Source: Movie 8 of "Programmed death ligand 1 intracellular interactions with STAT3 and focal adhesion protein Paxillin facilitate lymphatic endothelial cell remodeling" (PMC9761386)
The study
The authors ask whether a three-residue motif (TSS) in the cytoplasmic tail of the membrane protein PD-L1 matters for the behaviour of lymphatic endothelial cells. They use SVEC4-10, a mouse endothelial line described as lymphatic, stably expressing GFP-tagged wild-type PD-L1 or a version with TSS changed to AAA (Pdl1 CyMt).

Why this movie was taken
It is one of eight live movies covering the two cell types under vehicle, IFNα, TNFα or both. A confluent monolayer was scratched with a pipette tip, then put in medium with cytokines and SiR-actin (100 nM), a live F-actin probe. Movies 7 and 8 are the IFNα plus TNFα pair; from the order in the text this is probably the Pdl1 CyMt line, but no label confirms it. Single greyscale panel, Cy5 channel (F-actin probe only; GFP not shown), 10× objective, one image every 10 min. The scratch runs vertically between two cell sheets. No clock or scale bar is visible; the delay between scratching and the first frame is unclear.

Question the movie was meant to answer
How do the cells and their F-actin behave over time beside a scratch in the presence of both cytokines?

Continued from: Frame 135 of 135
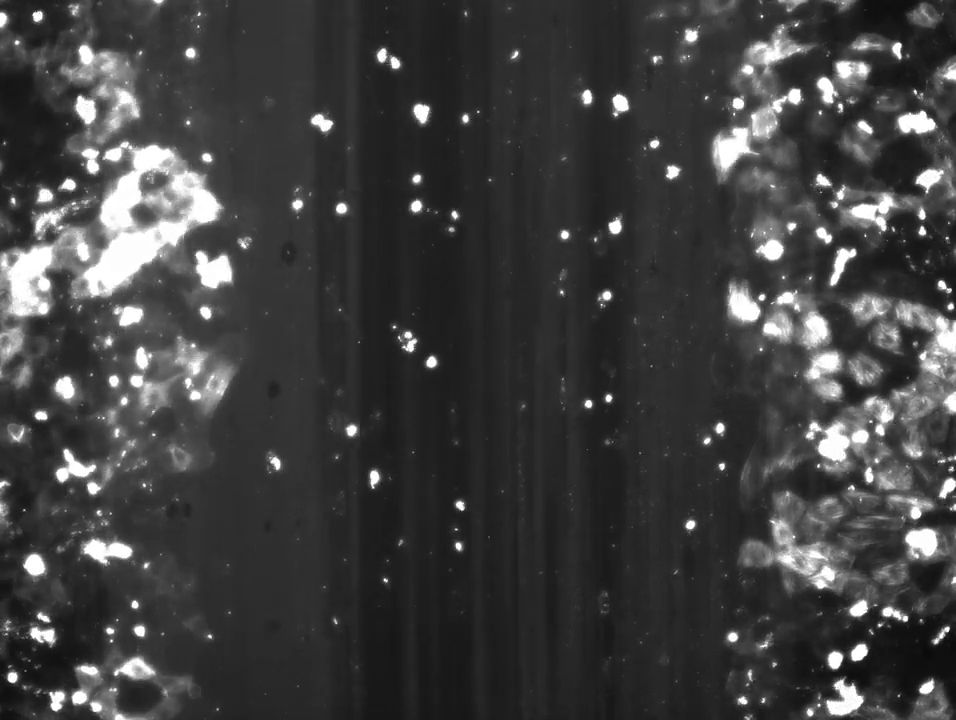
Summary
Endothelial sheets normally close a wound when border cells extend Rac- and Arp2/3-driven lamellipodia, grip the matrix and pull followers through actin-linked junctions. Here that programme barely took hold. The strip narrowed by only 6–8% in 18 h (about a fifth of the frames repeat an image, so the file spans 18 h), with the most active border cells gaining about half a cell width. Cells kept remodelling F-actin in place. On the left, the tip cell became a dense block by 2 h, while a fan-shaped neighbour rounded, respread and crept forward. On the right, a corner cell collapsed by about 6 h, partly respread by 8.7 h and was compact again by 14.8 h. The left sheet opened two large holes, each within about ten minutes: one behind the fan-shaped cell near 6.2 h, one rimmed by dense F-actin near 10 h. The first was covered again by 16.7 h and the second mostly by 14.8 h, but by 17.7 h the border tip had separated and another hole had opened. Actomyosin tension probably often exceeded adhesion, and spreading served local repair more than advance. Loose bodies in the wound never visibly spread.

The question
The movie answers the descriptive question partly. Beside the scratch, with both cytokines present, cells stay motile in shape but scarcely migrate collectively (frames 1, 65 and 135). F-actin persists as stress fibres in many right-hand cells. It becomes dense in compact cells (frames 15, 48 and 112) and around openings (frames 79 and 135), while broad, sustained lamellipodia are not evident. At 10×, thin protrusions could be missed, and junctions, myosin and death are unlabelled. Measured the same way, movie 7, probably the other line with both cytokines, narrowed by about a fifth, and movie 1 by about a third or more. The stall here is therefore stronger than in those fields. One field per condition, unconfirmed labels and unequal starting widths still prevent assigning it to the TSS motif or the cytokines; that needs labelled pairs and replicates.

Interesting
1. The left sheet tears, largely refills and tears again (frames 47, 79, 112 and 135). Junctions or matrix grip may be weak under tension. TNFα causes stress fibres and cycling gaps in other endothelium [PMC12454053], though these holes are larger and longer-lived. I am fairly sure of the openings, less of their cause. Image VE-cadherin and a death dye together, and test whether a low dose of ROCK inhibitor prevents tearing.

2. Border cells contract and respread with little ground gained, so they may lack stable front–rear polarity rather than actin dynamics. I am moderately confident. A Rac biosensor and Golgi orientation would test this. SiR-actin derives from an actin-stabilising compound, but it was used throughout the series and other sheets advanced more, so the probe alone is an unlikely cause; unstained or Lifeact-expressing controls would settle it.

3. Neither sheet nor loose bodies colonise the scraped strip. The tip may have removed matrix, but sheets in other movies do move onto scratched floor, so this would need a deeper scrape here; it is speculative, and the loose bodies may be dead. Compare barrier-insert gaps or a fibronectin-recoated scratch, with a viability dye.

